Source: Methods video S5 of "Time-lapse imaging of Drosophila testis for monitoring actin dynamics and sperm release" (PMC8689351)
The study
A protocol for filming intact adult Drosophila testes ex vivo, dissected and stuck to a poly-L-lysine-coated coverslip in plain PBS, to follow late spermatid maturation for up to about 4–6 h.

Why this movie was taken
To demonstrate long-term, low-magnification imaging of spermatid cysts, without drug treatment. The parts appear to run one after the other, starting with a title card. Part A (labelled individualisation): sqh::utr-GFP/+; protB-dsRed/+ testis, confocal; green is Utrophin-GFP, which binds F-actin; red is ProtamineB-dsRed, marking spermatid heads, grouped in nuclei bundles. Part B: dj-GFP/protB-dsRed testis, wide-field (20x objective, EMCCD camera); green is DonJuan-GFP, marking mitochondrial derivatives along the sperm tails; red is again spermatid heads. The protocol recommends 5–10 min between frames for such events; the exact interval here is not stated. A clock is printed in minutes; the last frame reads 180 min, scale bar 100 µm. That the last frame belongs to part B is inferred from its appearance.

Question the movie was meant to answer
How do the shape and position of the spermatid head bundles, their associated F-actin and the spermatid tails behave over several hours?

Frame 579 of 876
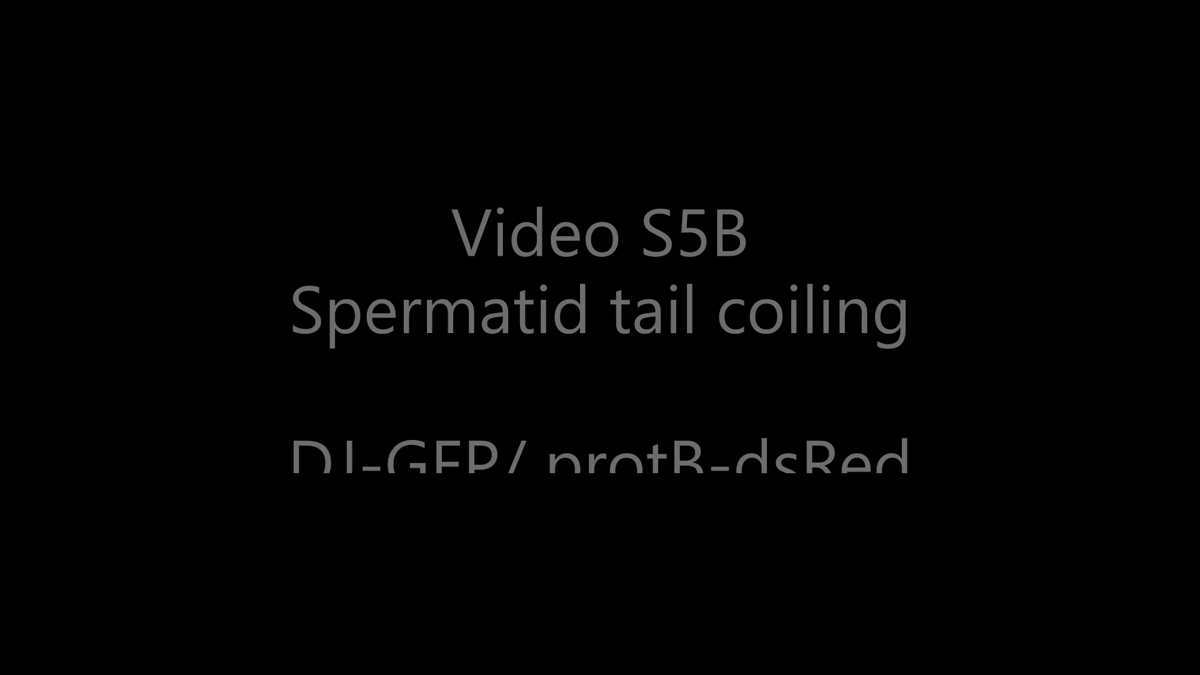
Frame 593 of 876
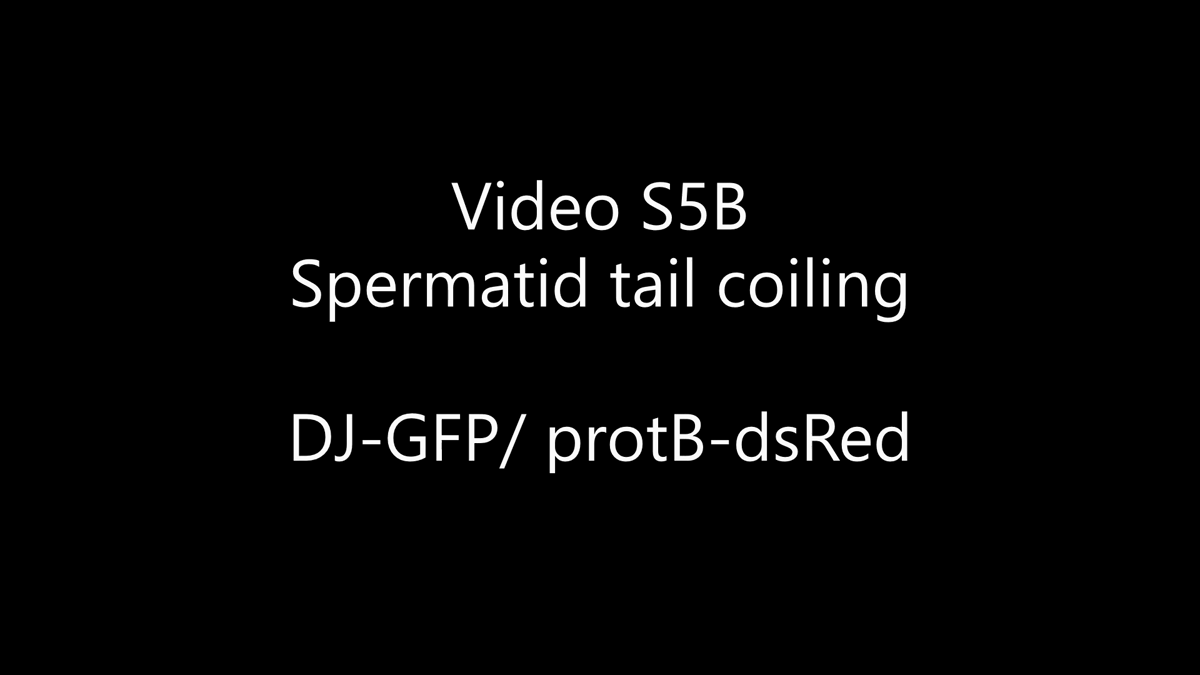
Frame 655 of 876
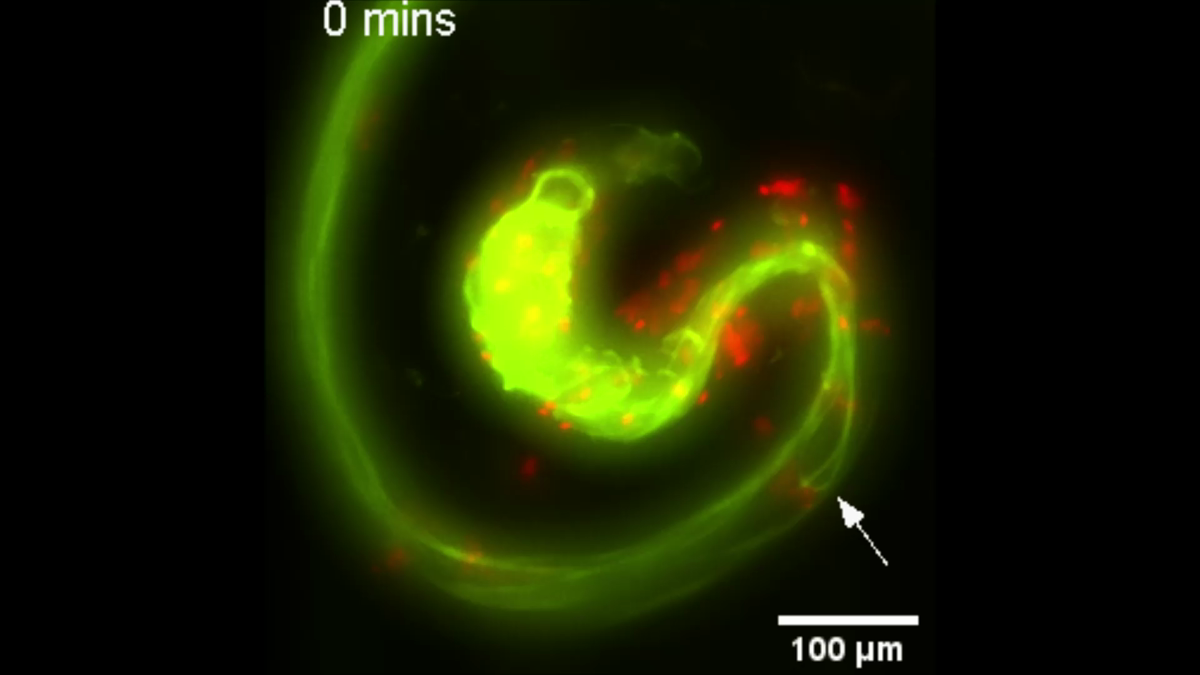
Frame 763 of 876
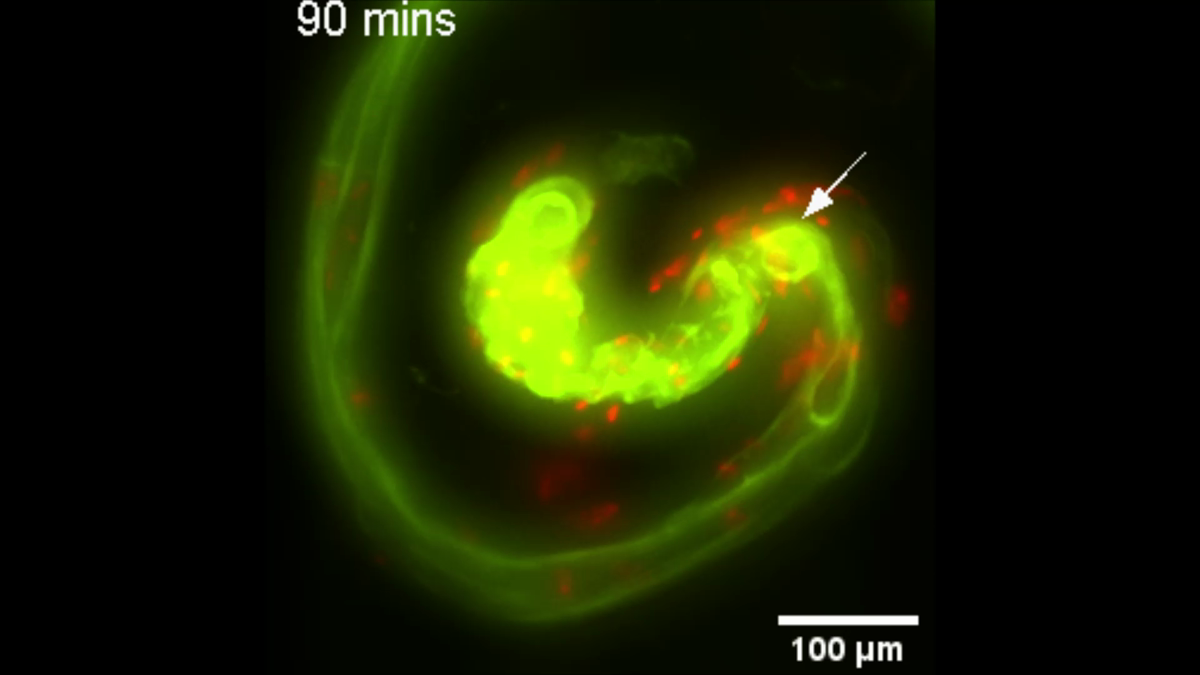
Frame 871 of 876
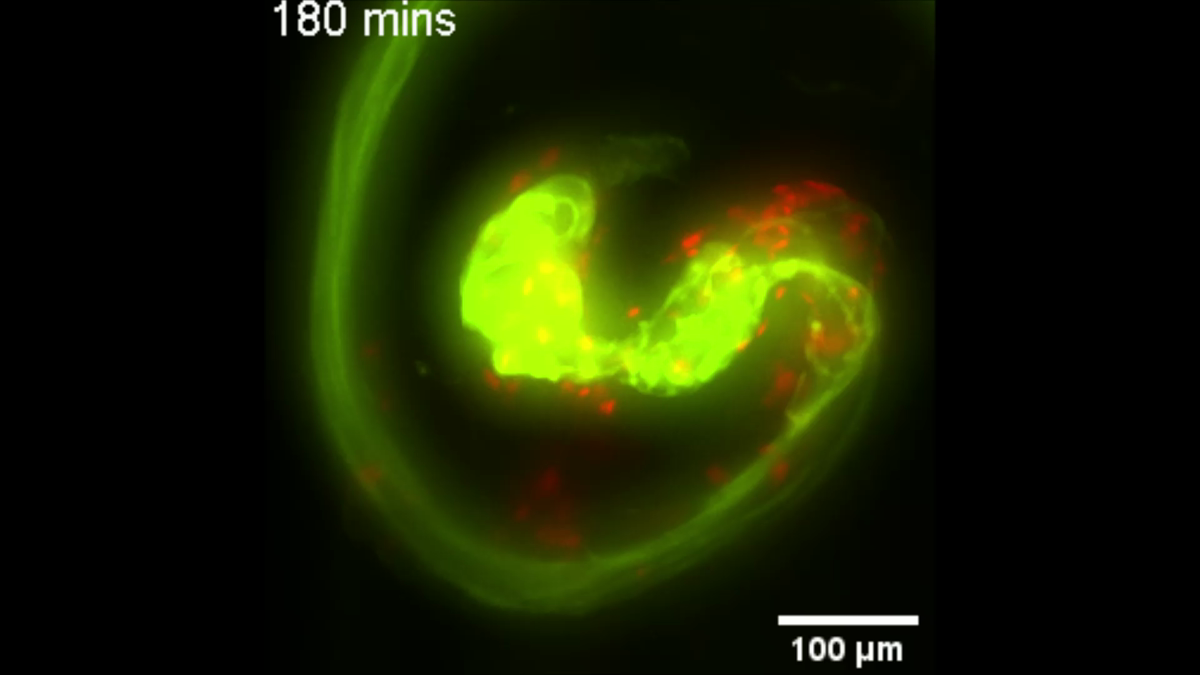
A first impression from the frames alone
A broad bridge of tails becomes a narrow neck as the second coil mass fills. Tails join the two masses broadly at 75 min. The junction becomes ragged at 90-95 min, is narrow by 115 min and stays so until 180 min, while the mass on the testis side grows compact. The timing overlaps arrival of the marked coil. A valve-like closure of the duct or sheath could hold coils back while sperm are packed. Onward passage of tails or withdrawal of tails from the neck would look similar. No sperm flow is resolved, so the direction of transfer is open.

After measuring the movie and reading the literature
Thin gap between two masses of coiled sperm
In one filmed fly testis, the bright bridge of tails between two packed masses of sperm thinned over about 45 minutes and most sharply as the tissue shifted and was briefly squeezed; sliding of coiling tails explains this better than a lasting valve, but no wall was visible and the cause is untested.

The tests that would settle the cause, a labelled wall, a 3D stack, unsaturated GFP and tracking of single tails, cannot be run on this file. The signal balance that could be run was mixed.

Late fly sperm tails, nearly 2 mm long, coil at the testis base in the terminal epithelium before release (established). Part B shows tails by DonJuan-GFP and heads by dsRed. The first reader saw a broad bridge between two tail masses become a narrow neck and proposed a valve-like closure.

In 1 of 1 testis the bright core of the bridge does thin. Strong-GFP width at a fixed position fell from 45 µm at 80 min to 9 µm at 120 min and stayed low. A centre-independent bottleneck went from 29.5 to 14.1 µm at a high threshold but from 55.0 to 60.9 µm at the lowest one. So this is loss of bright tails in the core, not a clear pinch of the outline. Loss began before the stated start.

The sharp step at 105-120 min coincides with tissue movement. Eight of 8 tracked head bundles at the neck or to its right moved left by 6.5-18.8 µm, while 3 of 3 in the left mass moved 2.9 µm or less. Spacing of heads across the tissue fell by 14-22% in 6 of 6 pairs, which share five heads. This favours some squeeze. But spacing returned to within 2 µm of its 75 min value or wider in 5 of 6 pairs while the gap persisted, which speaks against a lasting closure. Heads on both sides suggest a site inside the terminal epithelium rather than the duct (inference).

From 75 to 105 min the neck lost 529 µm2 of bright area and the right mass gained 519, which fits tails drawn upstream, though an arriving coil adds to the right. In the sharp step the right did not gain (GFP>200), so direction of transfer is not shown. The left mass is too saturated to read.

Sliding of tails into coils, exposed by a tissue shift, is my preferred account at about 50%; tissue re-arrangement alone is the main rival.

The source paper reports coiling and cyst movement; its Figure 2B prints the 115 min image with the gap unremarked. The nearest work, PMC6398457, describes cyst movement, rotation and release. What is left is an unremarked detail in one testis; no other movie opened can test it.

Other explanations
1. Sheath movement (muscle or passive recoil) re-arranges the same tails in projection or depth. About 28%. For: the sharp step coincides with an 8 of 8 leftward shift of heads and a 6 of 6 transient squeeze, and the areas do not balance at that step. Against: thinning precedes the shift and the gap stays afterwards; head sharpness from 105 to 120 min rose in 6 of 11 and fell in 5 of 11, so no general loss of focus, although local depth change is possible.
2. Lasting valve-like closure of duct or sheath. About 8%. For: abrupt step, persistence, and the squeeze at the same time. Against: head spacing recovers in 5 of 6 pairs while the gap persists, with 1 of 6 still narrower; outline at GFP>150 barely changes. The place has head bundles on both sides and so is probably inside the terminal epithelium, not the duct (inference). Not excluded, as no wall is labelled.
3. Bridge tails passed into the inner-end mass. About 10%. For: the left gained 209 µm2 at the sharp step and 283 over 75-180 min (GFP>200), and its saturation hides more. Against: the left fell 128 µm2 while most of the neck loss occurred, 75-105 min.
4. Display effect alone (saturation, glow, threshold). About 4%. For: the width trend reverses with threshold. Against: peak at the neck drops below saturation and separate strands appear. Stage drift is unlikely: fixed debris stayed within 1 px in x.

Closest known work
Nearest: PMC6398457 (opened by passages). Same place and process: cysts enter the terminal epithelium, rotate, and release tails first, with tension conjectured during coiling and movement. Left as new: only a thinning gap between two tail masses with a tissue shift, in one testis.
PMC8689351 (opened by passages): same movie; coiling and cyst movement reported, gap not described.
PMC2683793 (opened by passages): heads stay attached to the testis wall during coiling; no tail-mass gap in passages read.
PMC10928582 (opened by passages): terminal epithelium anchors bundles; no constriction found.
PMC4725342 (opened by passages): smooth-like muscle surrounds the testis; no visible constrictions in knockdowns; no valve behaviour in passages read.
PMC7840184 (abstract only): sheath contraction moves sperm in mouse.
Dubey et al. 2016 did not come up in the search.

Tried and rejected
My first claims that flanking heads do not close in and that both sides move together were too strong: 6 of 6 pairs dip at 110-130 min, and left-mass heads hardly moved while neck and right heads did. The flow result showed similar motion across x 570-750 only, which excludes most of the left mass; it recovered an imposed 6 px shift as 6.0. Full-field flow underestimated head motion and was not used. Phase-correlation drift gave near zero even where tissue moved and was discarded. Polar width depends on a fixed centre, hence the bottleneck test. Of 20 head bundles tracked, 9 fell to 0.75 match or below and were dropped; of the 11 kept, a few reach only 0.76-0.79, so their individual distances are soft; that group includes the right-of-neck head and both outer flanking heads. An earlier sector count overlapped the neck and was replaced. Part A analysis printed nothing.

